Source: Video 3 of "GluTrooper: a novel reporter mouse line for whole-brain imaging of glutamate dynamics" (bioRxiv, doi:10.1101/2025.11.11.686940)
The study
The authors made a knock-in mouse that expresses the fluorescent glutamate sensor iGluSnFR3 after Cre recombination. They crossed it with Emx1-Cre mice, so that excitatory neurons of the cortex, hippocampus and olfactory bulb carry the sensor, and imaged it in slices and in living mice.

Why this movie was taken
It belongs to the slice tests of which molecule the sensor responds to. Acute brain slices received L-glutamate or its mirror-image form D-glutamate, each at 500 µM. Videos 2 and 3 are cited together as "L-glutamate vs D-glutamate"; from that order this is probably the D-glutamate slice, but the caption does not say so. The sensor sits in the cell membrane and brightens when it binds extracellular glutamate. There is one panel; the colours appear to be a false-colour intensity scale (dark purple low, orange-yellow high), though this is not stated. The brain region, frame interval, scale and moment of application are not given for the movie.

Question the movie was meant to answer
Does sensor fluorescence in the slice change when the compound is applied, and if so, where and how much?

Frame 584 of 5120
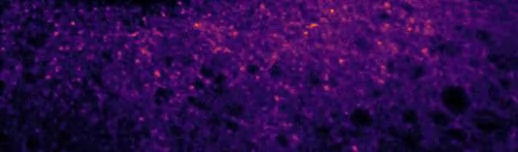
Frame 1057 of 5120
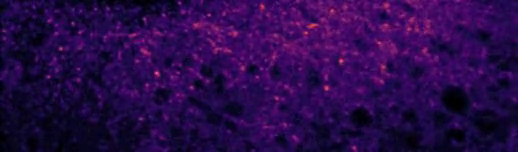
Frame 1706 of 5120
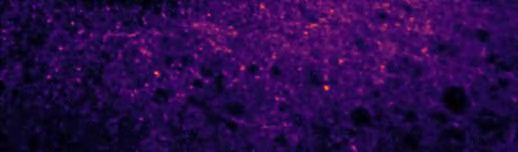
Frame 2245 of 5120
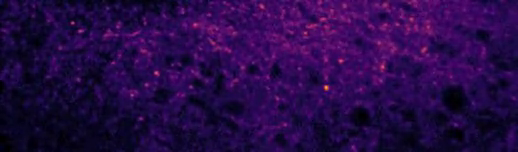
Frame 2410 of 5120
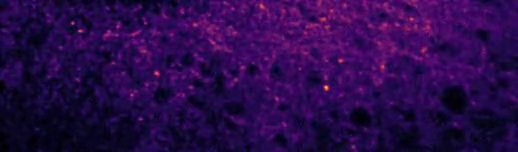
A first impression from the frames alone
Brief rounded glutamate-like clouds in a slice with no marked stimulus. About 19 diffuse bursts stand out in the notes. Examples are frames 55, 766, 1279, 1504, 2368, 3349 and 4276. Most reach about 1.5 to 4 times local level, spread across many bright and dark neuropil points, and fade within about 9 to 18 frames. The background does not mention them. One bouton is an unlikely source for clouds up to the width of the largest dark gap. In other work, plume-like glutamate events have been described in mouse cortex, notably with impaired astrocytic clearance. Whether these are the same is inference, because frame interval, scale and region are unknown. Synapse clusters, glia or injured processes at the cut surface could each be the source.

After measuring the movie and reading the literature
Spontaneous glutamate clouds in slices, already shown by authors
In one brain slice, 29 detected flashes of glutamate-sensor light, typically about 10 micrometres across and mostly about a second long or less, occur both before and after D-glutamate arrives; the authors show the same kind of event in another slice, and what releases the glutamate is untested.

What cannot be tested comes first: the movies contain no release blockers, reference channel or non-binding sensor, so neither the source nor the mechanism of these events can be determined.

What is seen is real. After inverting the colour scale, a detector finds 29 local brightenings and no darkenings of the same size, start and end frames excluded. All eight frames I checked by name are present. The bursts are rounded, with a median width of about 10 µm and a maximum of 18 µm, using the scale bar of Fig. 2D, which shows this field. Fifteen of 29 exceed 1.5 times local brightness, somewhat fewer than the first reader implied. Most last about a second or less, taking a frame rate inferred from Fig. 2E.

They are not tied to D-glutamate: 11 of 29 precede the field-wide rise, as expected by chance (p 0.58).

One measurement counts against the exact number. Nine of 29 bursts fall within 30 frames after a compression refresh, where 3.5 are expected (p 0.005), though the whole cycle shows no bias. Compression may alter which weak bursts are visible; it does not account for the largest, several of which lie far from a refresh.

Video 1, the authors' spontaneous recording, holds 166 merged events. Its large clouds stay in place (0.6 px shift, 49 measured) and decay within about 12 frames; 37 of 46 shrink towards a core. Events share sites more often than random positions, although uneven sensor labelling could contribute. The same recurrence test in Video 3 is not significant (p 0.08). Video 2 shows one similar edge event but is mostly black or saturated; the in vivo movie shows none clearly. Cloud texture does not follow baseline sensor brightness, which gives no support to a sensor origin but is a weak test in compressed data.

The best explanation is spontaneous local glutamate release spilling over many membranes. So wide a volume holds hundreds of synapses, so one bouton is unlikely; this is inference. Groups of synapses, astrocytes and injured processes remain equally open, and a non-glutamate fluorescence change is not excluded.

The authors already report patches with spontaneous fluctuations and plot brief and prolonged examples in Fig. 2B. What they leave out is that such events also occur in the D-glutamate slice, which Fig. 2E-F average away. The nearest other paper opened, PMC10550825, studies chiefly evoked astrocyte hotspots with the source tested. The plume papers could not be opened, so that comparison stays untested.

Verdict: real, seen in two slices, already displayed by the authors, and of unknown source.

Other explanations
1. Drifting debris or bubbles, about 4%. For: none found among bright events. Against: large Video 1 clouds rise and fall in place (0.6 px, 49 detections); the one obvious foreign object there is dark (frames 484-502).
2. Compression or display artefact making the large clouds, about 2%; higher for the weakest bursts. For: 9 of 29 shortly after refresh frames. Against: no bias over the full cycle, several of the largest (55, 163, 2368, 3349) are 55 or more frames after a refresh, graded decay in Video 1, and the authors plot such events.
3. Non-glutamate change in sensor or tissue fluorescence (pH, swelling, flavin), about 9%. For: no control channel, no texture match. Against: large, fast, reversible signal (inference).
Possible glutamate sources, none tested or preferred: many synapses or one axon arbor firing together; astrocytes; processes injured by slicing. D-glutamate as cause is unlikely: 11 of 29 precede its rise and Video 1 has them without it.

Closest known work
Nearest: the source preprint (opened), same event type in another slice. Left as new: only that they also occur in the D-glutamate slice, with approximate counts and sizes.
PMC10550825 (passages read): subsecond astrocyte glutamate hotspots in hippocampal slices and mouse visual cortex; same: local glutamate events; differs: chiefly evoked, synaptic blockers used, source tested.
PMC5114608 (passages read): local spontaneous iGluSnFR fluctuations near amyloid plaques in vivo, low in wild type; differs: disease model, not discrete clouds.
PMC11407764 (passages read): slice iGluSnFR after chemical ischaemia; evoked transients and resting surges, not clouds.
PMC5637115 and PMC10250197: listing only, not opened.
'Glutamate plume' papers in migraine-model mice are a lead from memory only: an article id I guessed was not in the open collection and searches did not return them.

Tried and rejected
Texture test: r about 0, no support. Negative control: 41 darkenings at first, 0 after excluding start and end frames. D-glutamate effect: none (p 0.58 and 0.26). Compression phase: my earlier statement that bursts do not follow the refresh was too strong; there is an early-phase excess (p 0.005) but no full-cycle bias. Recurrence: significant in Video 1 after merging, not in Video 3 (p 0.08); random positions ignored expression density, so uneven labelling could contribute. The shrinking core could partly reflect the display scale. Video 4 test crude, dominated by edge and whole-field changes. Event rates of Videos 1 and 3 not compared (different sampling and display). Frame-by-frame kinetics in Video 3 not measurable. Last search refused.

